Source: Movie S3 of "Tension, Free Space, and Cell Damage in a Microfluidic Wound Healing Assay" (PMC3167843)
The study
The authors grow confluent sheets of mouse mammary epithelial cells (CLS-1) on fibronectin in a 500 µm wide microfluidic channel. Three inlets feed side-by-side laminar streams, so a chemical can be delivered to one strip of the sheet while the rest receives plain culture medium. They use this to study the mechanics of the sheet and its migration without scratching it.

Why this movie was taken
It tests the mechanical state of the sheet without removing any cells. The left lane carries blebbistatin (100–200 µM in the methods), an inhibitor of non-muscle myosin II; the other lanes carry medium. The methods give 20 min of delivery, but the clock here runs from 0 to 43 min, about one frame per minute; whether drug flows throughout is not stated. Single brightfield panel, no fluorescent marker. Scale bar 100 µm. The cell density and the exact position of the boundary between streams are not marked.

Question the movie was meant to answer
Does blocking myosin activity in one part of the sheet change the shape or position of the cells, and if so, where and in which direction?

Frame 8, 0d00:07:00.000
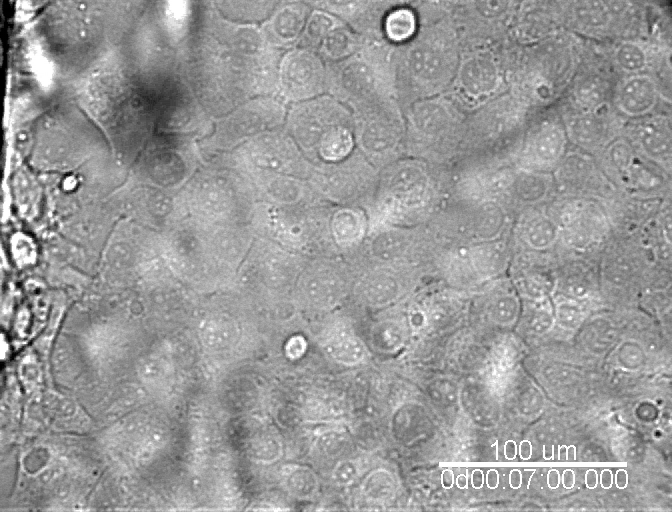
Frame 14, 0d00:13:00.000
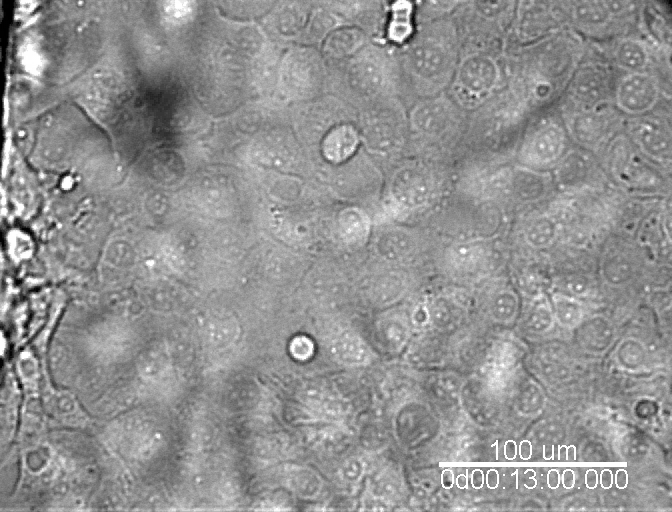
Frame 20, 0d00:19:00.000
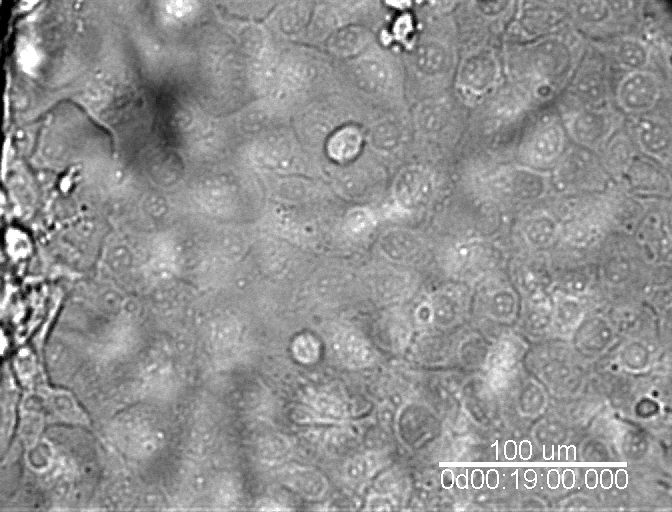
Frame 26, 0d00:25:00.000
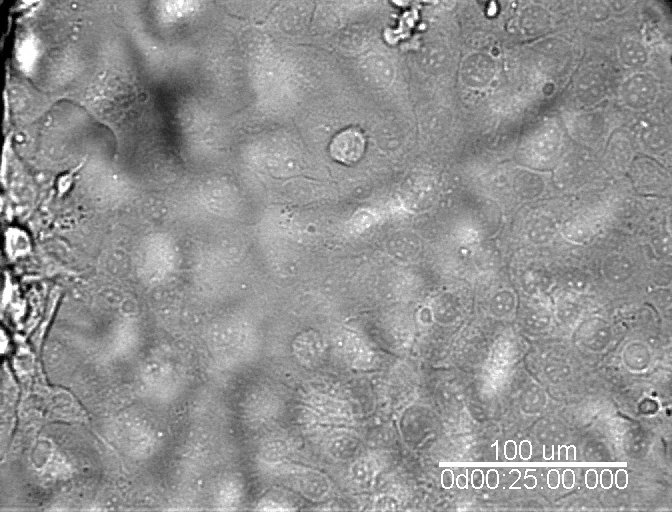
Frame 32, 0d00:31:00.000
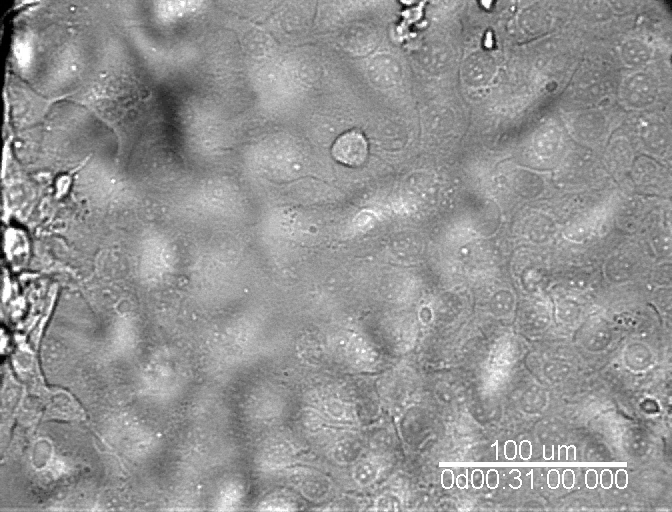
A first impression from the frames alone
Untouched sheet creeps away from the drug lane, with stretch on the drug side and shortening beyond. Frames: nuclei, inclusions and refractile bodies hold still for about 6 min, then move about 10-14 µm across the channel. Far medium-lane cells move only about 1-6 µm, so stage drift is excluded. Presumed treated cells lengthen while cells beyond shorten. Established: blebbistatin weakens myosin II contraction. Inference: the intact sheet stores contractile tension, and local relaxation lets untreated cells outpull treated ones. Displacement fades over roughly a hundred micrometres, so substrate adhesions probably absorb the imbalance locally. No vehicle control is shown.

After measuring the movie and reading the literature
Sheet shifts away from cells with blocked myosin
In one movie of an intact cell sheet with myosin blocked along one side, the zone near the edge of the drug stream moves about 13 µm towards untreated cells in 36 minutes, stretching the tissue on the drug side and squeezing the first 80 µm or so beyond, and the paper already reports this movement.

What is missing comes first. No vehicle, inactive drug, reversed lane or traction measurement exists for this experiment, and only one blebbistatin movie is supplied. So the motion can be checked, but not that the drug caused it, nor whether untreated cells pull or treated cells push.

An intact epithelial sheet is held in balance: each cell pulls on its neighbours and the matrix. Here blebbistatin should weaken that pull in the left strip. Block tracking shows little motion for about four minutes, then a slowing advance away from the drug wall. Between 150 and 195 µm, 45 of 45 tracks move more than 5 µm; beyond 253 µm, 0 of 104 do. The median peak is 13.4 µm at 172 µm. All 15 rows show stretch on the drug side of the peak, median +25%, and shortening beyond it, median -15%. Four intervals agree, and a synthetic displacement is recovered while a zero one stays zero. The rows overlap and belong to one sheet; strain stands in for cell shape, as outlines blur.

The peak sits where the drug stream should end: near the boundary label in Fig S4, and near the 170 µm midpoint calculated for other solutes in Fig 2G. This favours a mechanical imbalance at the drug edge. Several measurements limit it. Near the wall, 39 of 60 tracks move more than 2 µm the other way, and at 80-150 µm only 49 of 75 move forward, so the treated lane extends rather than travels as a block. A spreading strip would give the same tent. A focus change and a brightness step near 5-7 minutes blur the onset, and there is a small along-channel drift.

Trypsin Movies S1 and S2 show related retraction fading into the sheet, irregular in the denser panel. They are relatives, not repeats.

The finding belongs to the paper. Its text places retraction at the stream boundary and says treated cells elongate and are presumably pulled. The movie legend agrees. Fig 3I plots the arrows, Fig 3J about 0.36 µm/min, and Fig S4 maps this field at 0.41 µm/min. The nearest later work I opened lowers RhoA activity locally and also moves MDCK cells outward. What the text leaves unstated is the shortening of the medium side and its reach: half-maximum 48 µm there against 32 µm on the drug side, with fitted lengths that depend on the model. That is a small quantitative addition from one sheet.

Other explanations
1) Treated cells spread and push. Predicts the same stretch and shortening, plus extension towards both sides, which the near-wall motion fits (39 of 60 tracks). Not excluded. About 0.3 as a sizeable contribution (overlaps with the best explanation), 0.08 alone. 
2) Flow start, shear or vehicle in the left lane. Flow is along the channel and calculated shear is flat across the boundary (Fig 2H), against a shear cause; vehicle is untested. About 0.07. 
3) Ordinary collective migration. Against: 45 of 45 core tracks move together after a still period and 0 of 104 far tracks exceed 5 µm; but no undisturbed sheet is available. About 0.02. 
4) Stage drift, focus or tracking artefact. Against: still far field, synthetic control, four intervals. About 0.01 for the main motion; likely for the along-channel shift, possible for the first 1 µm. 
5) Blebbistatin phototoxicity or aggregates at 100-200 µM (PMC4886532, abstract only). Does not itself predict direction. About 0.02.

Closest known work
Nearest: PMC3167843, the source (opened): same movie, motion, boundary location and explanation. Left as new: only the explicit medium-side shortening (about -15%) and the decay distances, which its maps imply but the text does not state. 
PMC5309899 (opened in passages): local optogenetic decrease of RhoA activity moves MDCK cells out of the illuminated region; local increase pulls neighbours in, vanishing within about 15 µm. Same physics; other tool, cell type, soft gel, shorter range. 
PMC13507329 (opened in passages): model of a contracting viscoelastic layer on an elastic foundation; activation, not relaxation. 
PMC10511242 (opened in passages): force passing in cell pairs after RhoA activation. 
PMC4683098 (opening of abstract only): local optogenetic loss of contractility in fly embryos.

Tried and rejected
Whole-band phase correlation mixed motions (one 84 px error) and was replaced. Brightness ratio across x is nearly flat and does not show the drug lane. A whole-pixel tracker failed its synthetic control; its results were discarded and the sub-pixel version passed. Junction fading as a drug sign was rejected: contrast drops across the whole field at the focus change. A row-count script crashed on lost tracks and was rerun with them excluded. Cell-outline measurement was judged not possible at frame 44 because junctions are invisible in much of the zone. Searches for the same local-drug assay returned mainly the source.

